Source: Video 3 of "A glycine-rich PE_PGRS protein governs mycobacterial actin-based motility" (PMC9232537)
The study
The authors study MirA, a protein of the PE_PGRS family from the bacterial pathogen Mycobacterium marinum, and ask what it does in infected host cells and when it is expressed in host cells without bacteria.

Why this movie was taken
It shows living human U2OS cells with no bacteria, transfected with a plasmid expressing MirA lacking its N-terminal PE domain (MirA∆PE). MirA itself is not labelled. The cells stably express F-tractin-mCherry, a marker of F-actin (red), and lipid droplets are stained with BODIPY 493/503 (green). Top panel: both channels merged. Bottom panel: F-tractin-mCherry alone, in grey, same field. One image every 5 s for 135 s; the printed clock is min:sec, from 00:00 to 02:15. The file plays the same sequence three times, so a jump back to 00:00 is a repeat. Scale bar 5 µm. There is no untransfected control in this movie.

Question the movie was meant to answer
In cells expressing this bacterial protein, where is F-actin relative to the lipid droplets, and how do both behave over time?

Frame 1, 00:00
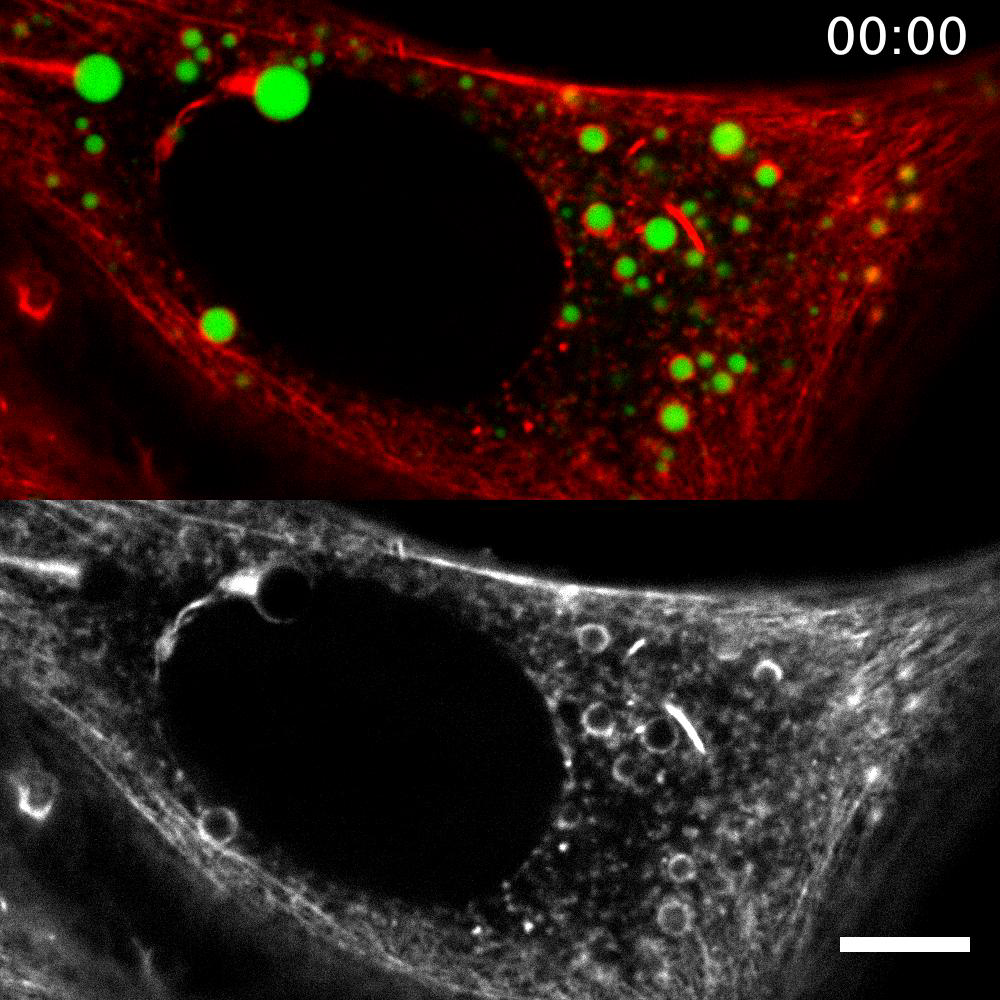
This human U2OS cell normally stores neutral lipid in droplets, each an oil core wrapped in a phospholipid monolayer with attached proteins, and builds F-actin mainly into its cortex and stress fibres. In other work, lipid droplets move bidirectionally along microtubules (PMC4446796), while cytosolic *M. marinum* polymerises actin tails that propel it (PMC2673685), using host N-WASP and Arp2/3. With no bacteria here, the movie asks whether MirA∆PE alone goes with actin assembly at droplets, and whether that actin moves them.

At the start, the cell has ordinary peripheral actin bundles around a nucleus that excludes F-tractin, but it also carries F-actin on many droplets. Several have thin F-tractin shells around the BODIPY-stained core, and one has a brighter cap on one side. The two largest, about 2 µm across, each abut a dense actin bundle on one side; the bundle at the nuclear edge narrows into a strand curving along the nucleus, whose swollen far part carries a small, dim droplet. This polarity resembles a comet tail, probably from one-sided nucleation, although the strand may belong partly to the small droplet. Other droplets show little actin, and a short curved rod lies beside one without clearly joining it.

One frame cannot show polymerisation or propulsion, and with MirA unlabelled and no untransfected control, its role remains an inference.

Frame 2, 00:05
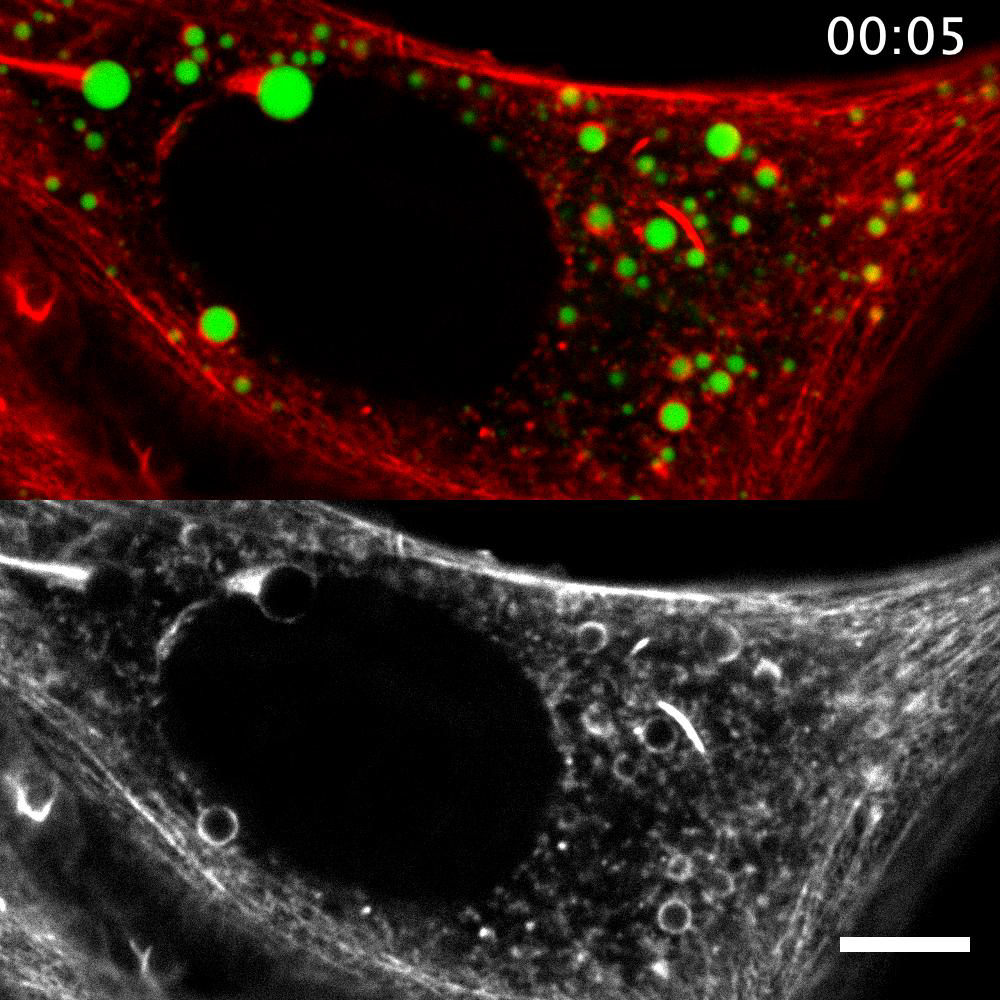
The largest droplet away from the nucleus has begun to behave as if actin is pushing it: it advanced about 0.4 µm in 5 s, head-first away from its F-actin bundle, and the bundle's front end stayed against its rear. Droplets elsewhere, including several with shells, barely shifted, so this is not whole-cell drift. The rate, roughly 5 µm/min, is of the order known for actin-propelled bacteria. Filaments are probably assembling at the droplet surface, though a microtubule motor towing both, or a single random step, is not yet excluded. The large droplet at the nuclear edge moved only about 0.1 µm in the same sense, too little to call propulsion.

The small capped droplet stayed put while its cap went from an arc to a peaked shape, possibly early tail remodelling. A slight focus change probably explains the newly visible shells, and could also account for the cap, the fainter perinuclear strand and the slightly longer curved rod.

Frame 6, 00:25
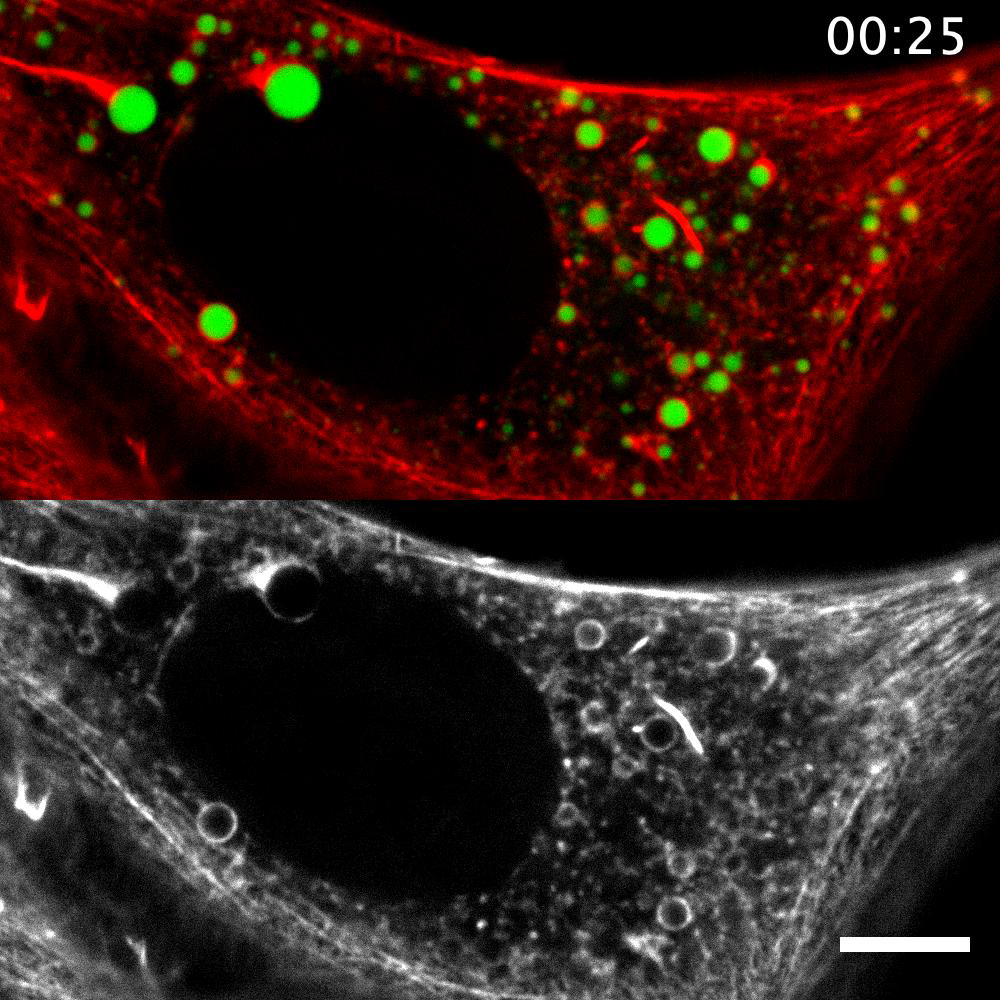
The largest droplet away from the nucleus is now moving steadily with its comet tail: it covered about 1.4 µm in 20 s (roughly 4 µm/min), in similar steps, ruling out the single random jump left open earlier. Its F-actin tail stays against the droplet's rear and bends along the path travelled, while the older part stays roughly in place and thins. This fits filaments assembling at the droplet surface and disassembling behind, and makes towing of droplet and tail as one unit less likely.

The droplet at the nuclear edge crept only about 0.3 µm as its tail shortened and the perinuclear strand faded, probably because old filaments were lost faster than new ones were added, though focus may contribute. The small capped droplet and a larger neighbour with a thicker one-sided shell also shifted 0.2–0.3 µm away from their denser actin, while the evenly coated droplet beside the nucleus barely moved. Asymmetric assembly therefore probably matters more than actin coating alone.

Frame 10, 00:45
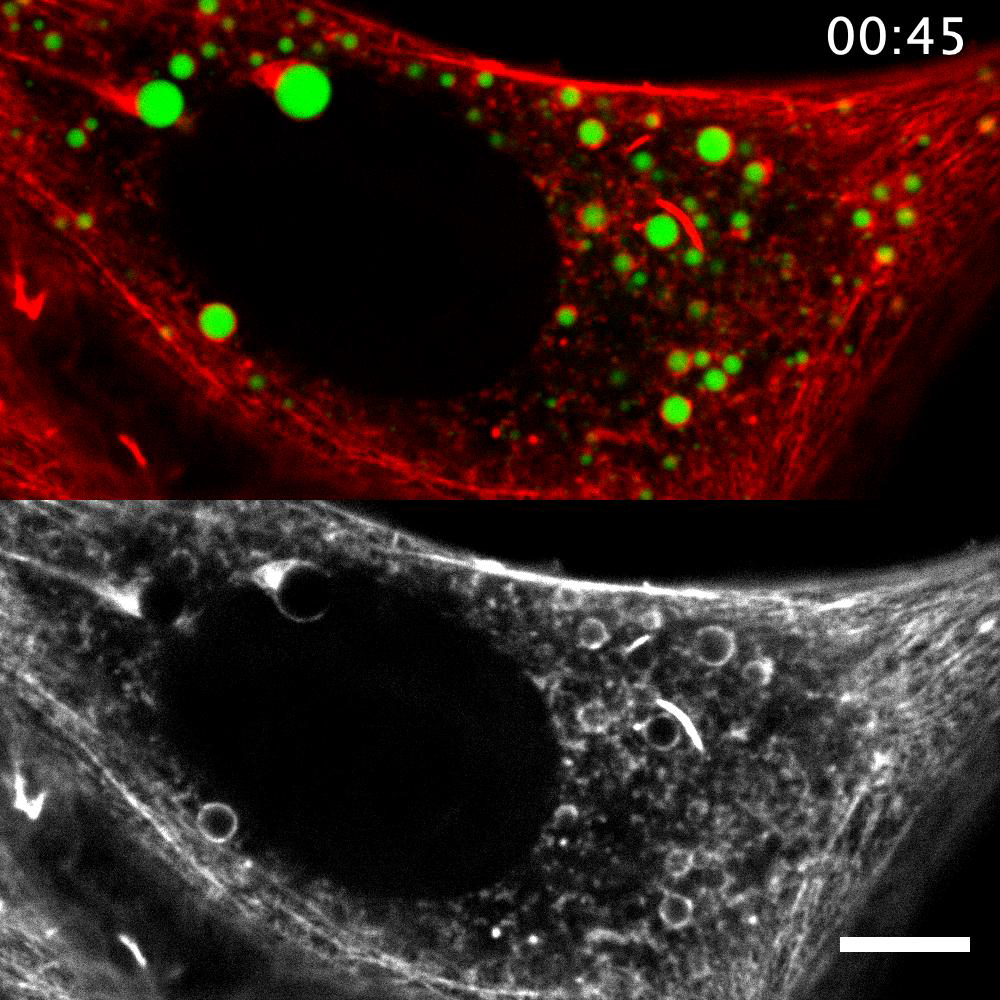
The droplet that started away from the nucleus keeps advancing on its comet tail, but it slows and turns as it meets the nuclear margin. It covered about 1.1 µm in 20 s, with its 5 s steps shrinking from roughly 0.3 to 0.2 µm, and its heading swung by more than 45°, from toward the nucleus to obliquely away from it. F-actin remains dense at its rear while the older tail dims and thins, so assembly probably continues at the surface as older filaments turn over. Resistance from the nucleus, crowded cytoplasm or the small actin-associated droplet now wedged between it and the nucleus could explain the slowing and the turn; weaker assembly could also slow it.

The nuclear-edge droplet moved about 0.4 µm, directly away from a persistent F-actin wedge, making propulsion more convincing than before. The perinuclear strand has broken into fragments, consistent with disassembly.

The small capped droplet crept about 0.2 µm as its cap shrank, whereas its larger neighbour nearly stopped once its shell became more even. The evenly coated droplet beside the nucleus stayed put. This supports asymmetry as the driver, though only as a correlation. The curved rod hardly moved and drives no visible droplet.

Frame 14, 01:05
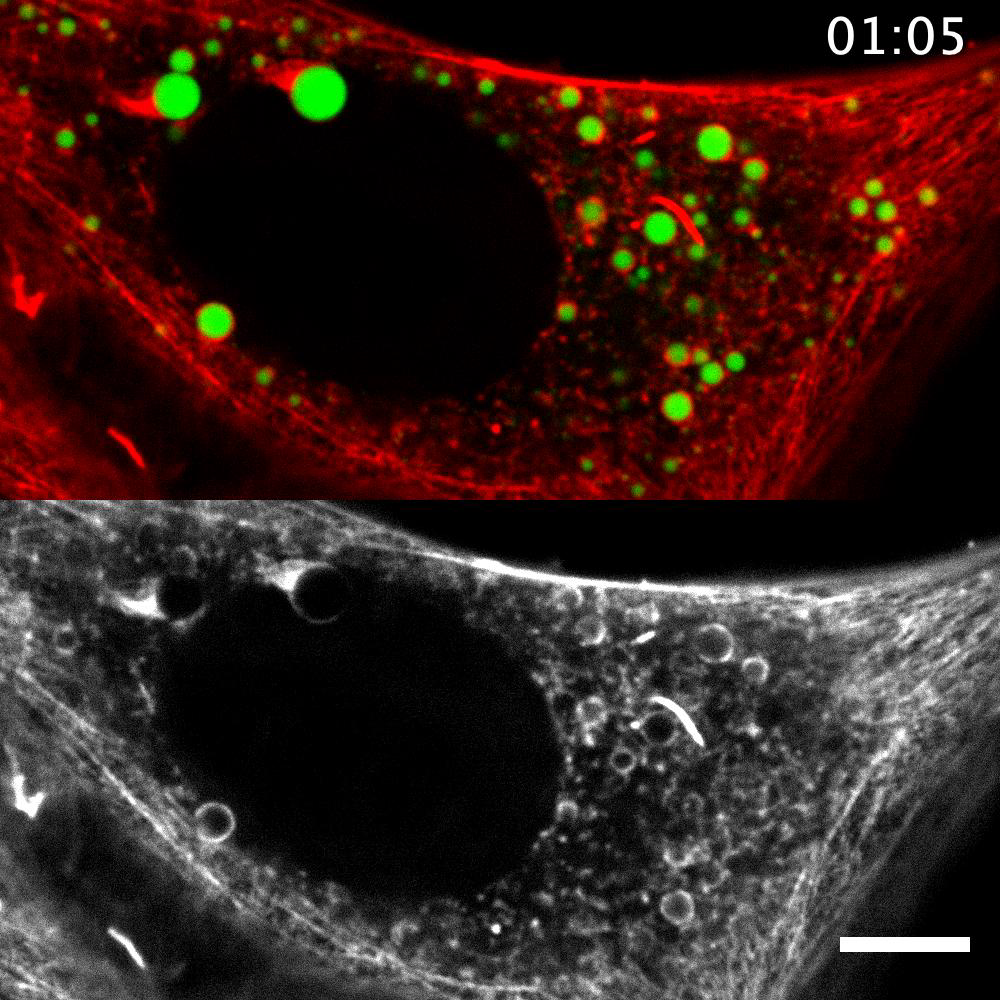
The first-moving tailed droplet is still being pushed and, having turned away from the nucleus, now runs along its margin. It covered about 0.7 µm in 20 s (roughly 2 µm/min), slowing most as it came up against a smaller droplet. Its dense tail swung behind the new heading while the long older strand faded, so new filaments probably keep assembling at the rear as old ones are lost. On its nucleus-facing flank lies an F-actin patch belonging, at least in part, to a small, dim droplet squeezed between it and the nucleus. That droplet slipped back along the nuclear edge as the large one passed, leaving the actin on its trailing side, so contact with it may help deflect the large droplet, as may nuclear resistance.

The nuclear-edge droplet sped up, moving about 0.6 µm directly away from its wedge, strengthening the case for propulsion there. The small capped droplet's cap resolved into an even ring and it hardly moved, like other ringed droplets, again linking motion to asymmetry.

Tail-less small droplets near the cell's tapering end also shuffled up to about 0.8 µm, probably by microtubule transport or cytoplasmic motion, so displacement alone does not prove actin propulsion. Beyond the lower bundle, a droplet-free F-actin rod lengthened by about 0.6 µm at one end, by growth or tilting into focus.

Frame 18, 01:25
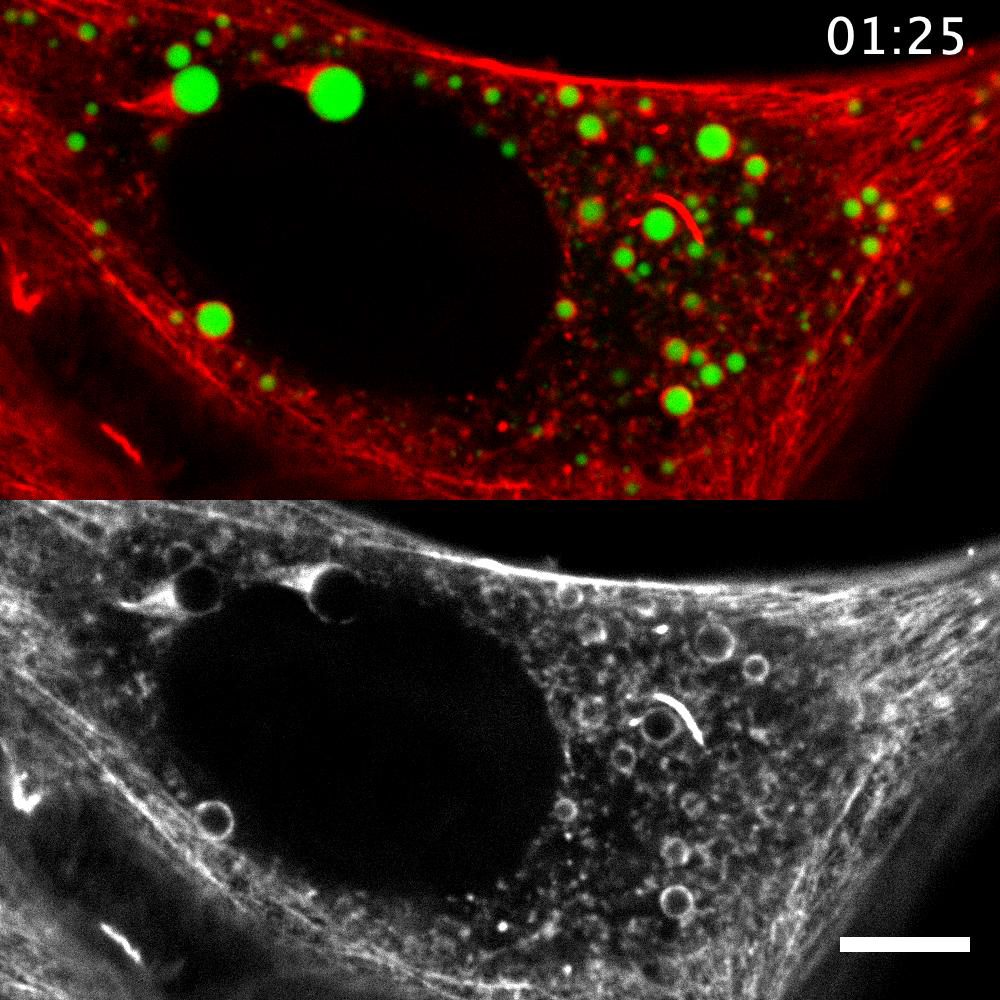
Both large tailed droplets are now being propelled at a similar, steady rate. The first-moving one covered about 0.75 µm in 20 s and the nuclear-edge one about 0.65 µm (each roughly 2 µm/min), so the first one's slowdown has levelled off. F-actin stays densest against each rear and tapers to a narrow tip. The first droplet's tail lengthened from about 1.5 to 2.1 µm because its distal tip stayed almost in place while the droplet advanced, so assembly at the droplet probably outpaced loss behind, with the older filaments held in the cytoplasm.

This droplet slid past the smaller droplet it had met, staying beside it without fusing. On its nuclear flank, the small, dim droplet moved about 0.7 µm the opposite way along the nuclear edge, and the F-actin patch stayed with that droplet, at first on its trailing side. The patch therefore contributes little to the large droplet's thrust, which probably comes from the rear tail, and the small droplet may have its own actin.

The evenly ringed droplet on the nucleus's opposite side stayed put. A small ringed droplet behind the tails lost its shell, then shifted about 0.3 µm in one step. Shells may thus be transient and sometimes restraining, though a focus change could explain the loss.

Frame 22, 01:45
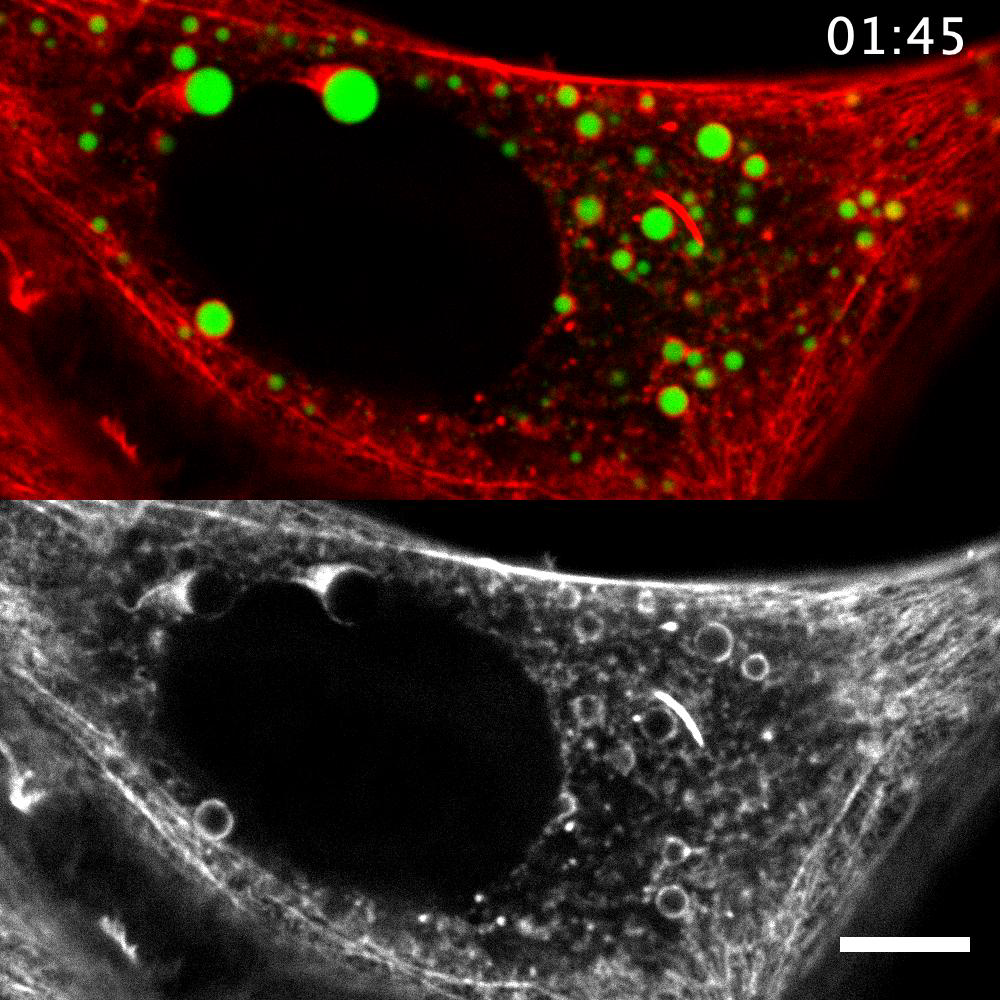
Comet tails still propel both large droplets, now slightly slower. Each covered about 0.55 µm in 20 s (roughly 1.7 µm/min). The tail of the droplet farther along the nucleus has become a thick F-actin cup hugging the rear and flanks, with little at the front, as expected if filaments assemble mainly on the trailing surface. The other droplet's tail stretched: its thin, hooked distal tip stayed almost in place as the droplet advanced, so older filaments probably stay anchored in the cytoplasm, although this distal part is now thinning.

Nearby tail-less droplets moved in mixed directions, some with the large ones and at least one about 0.6 µm backward, while the nucleus held still, so a shared cytoplasmic flow does not explain the large droplets' advance. The smaller droplet that had been touched is now being left behind. Next to the peripheral bundle, a small droplet without a clear tail travelled about 1 µm along the bundle, as fast as the tailed droplets or faster, probably by motor transport.

The evenly ringed droplet across the nucleus again stayed put. At the nucleus's far edge, a small ringed droplet shifted about 0.2 µm as its shell became uneven, but a bright F-actin spot beside it moved the same way and stayed about 0.9 µm from its centre. The spot was not left behind as a tail would be, so local shared motion or focus is as likely as one-sided assembly.

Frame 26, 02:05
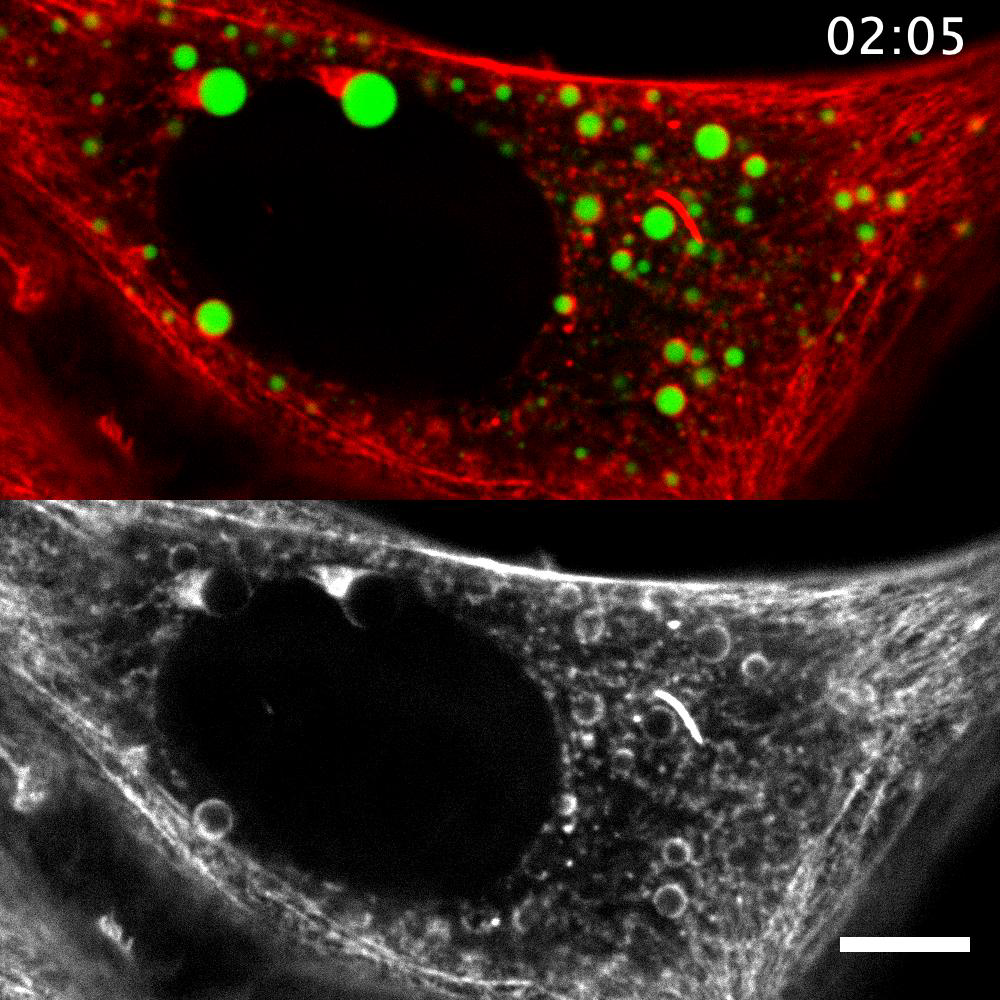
One-sided actin now accompanies movement on a smaller scale too. A small droplet between the peripheral bundle and the nucleus moved about 1 µm toward the nucleus in steady steps (roughly 3 µm/min), and an F-actin wedge became visible against its rear, while the evenly ringed droplet close by stayed put. It had already been travelling at about this rate along the bundle before the wedge showed, and it also came partly into focus, so the wedge may not be what started the motion, and motor transport remains possible. At the nuclear margin behind the large droplets, the small, dim droplet that had slipped back reversed and moved about 0.7 µm, with its F-actin patch on the trailing side. This fits actin pushing as well, though it lies partly out of focus.

Both large tailed droplets are still advancing: the nuclear-edge one, farther along, by about 0.7 µm, and the first-moving one behind it by about 0.55 µm. The latter's thin, hooked tail thinned and had disappeared by the end, leaving a short dense wedge at its rear. Older filaments probably disassembled while assembly continued at the droplet, reversing the earlier tail lengthening.

The small ringed droplet at the nucleus's far edge became more heavily covered by F-actin on one side but barely moved, so asymmetry alone does not guarantee propulsion.

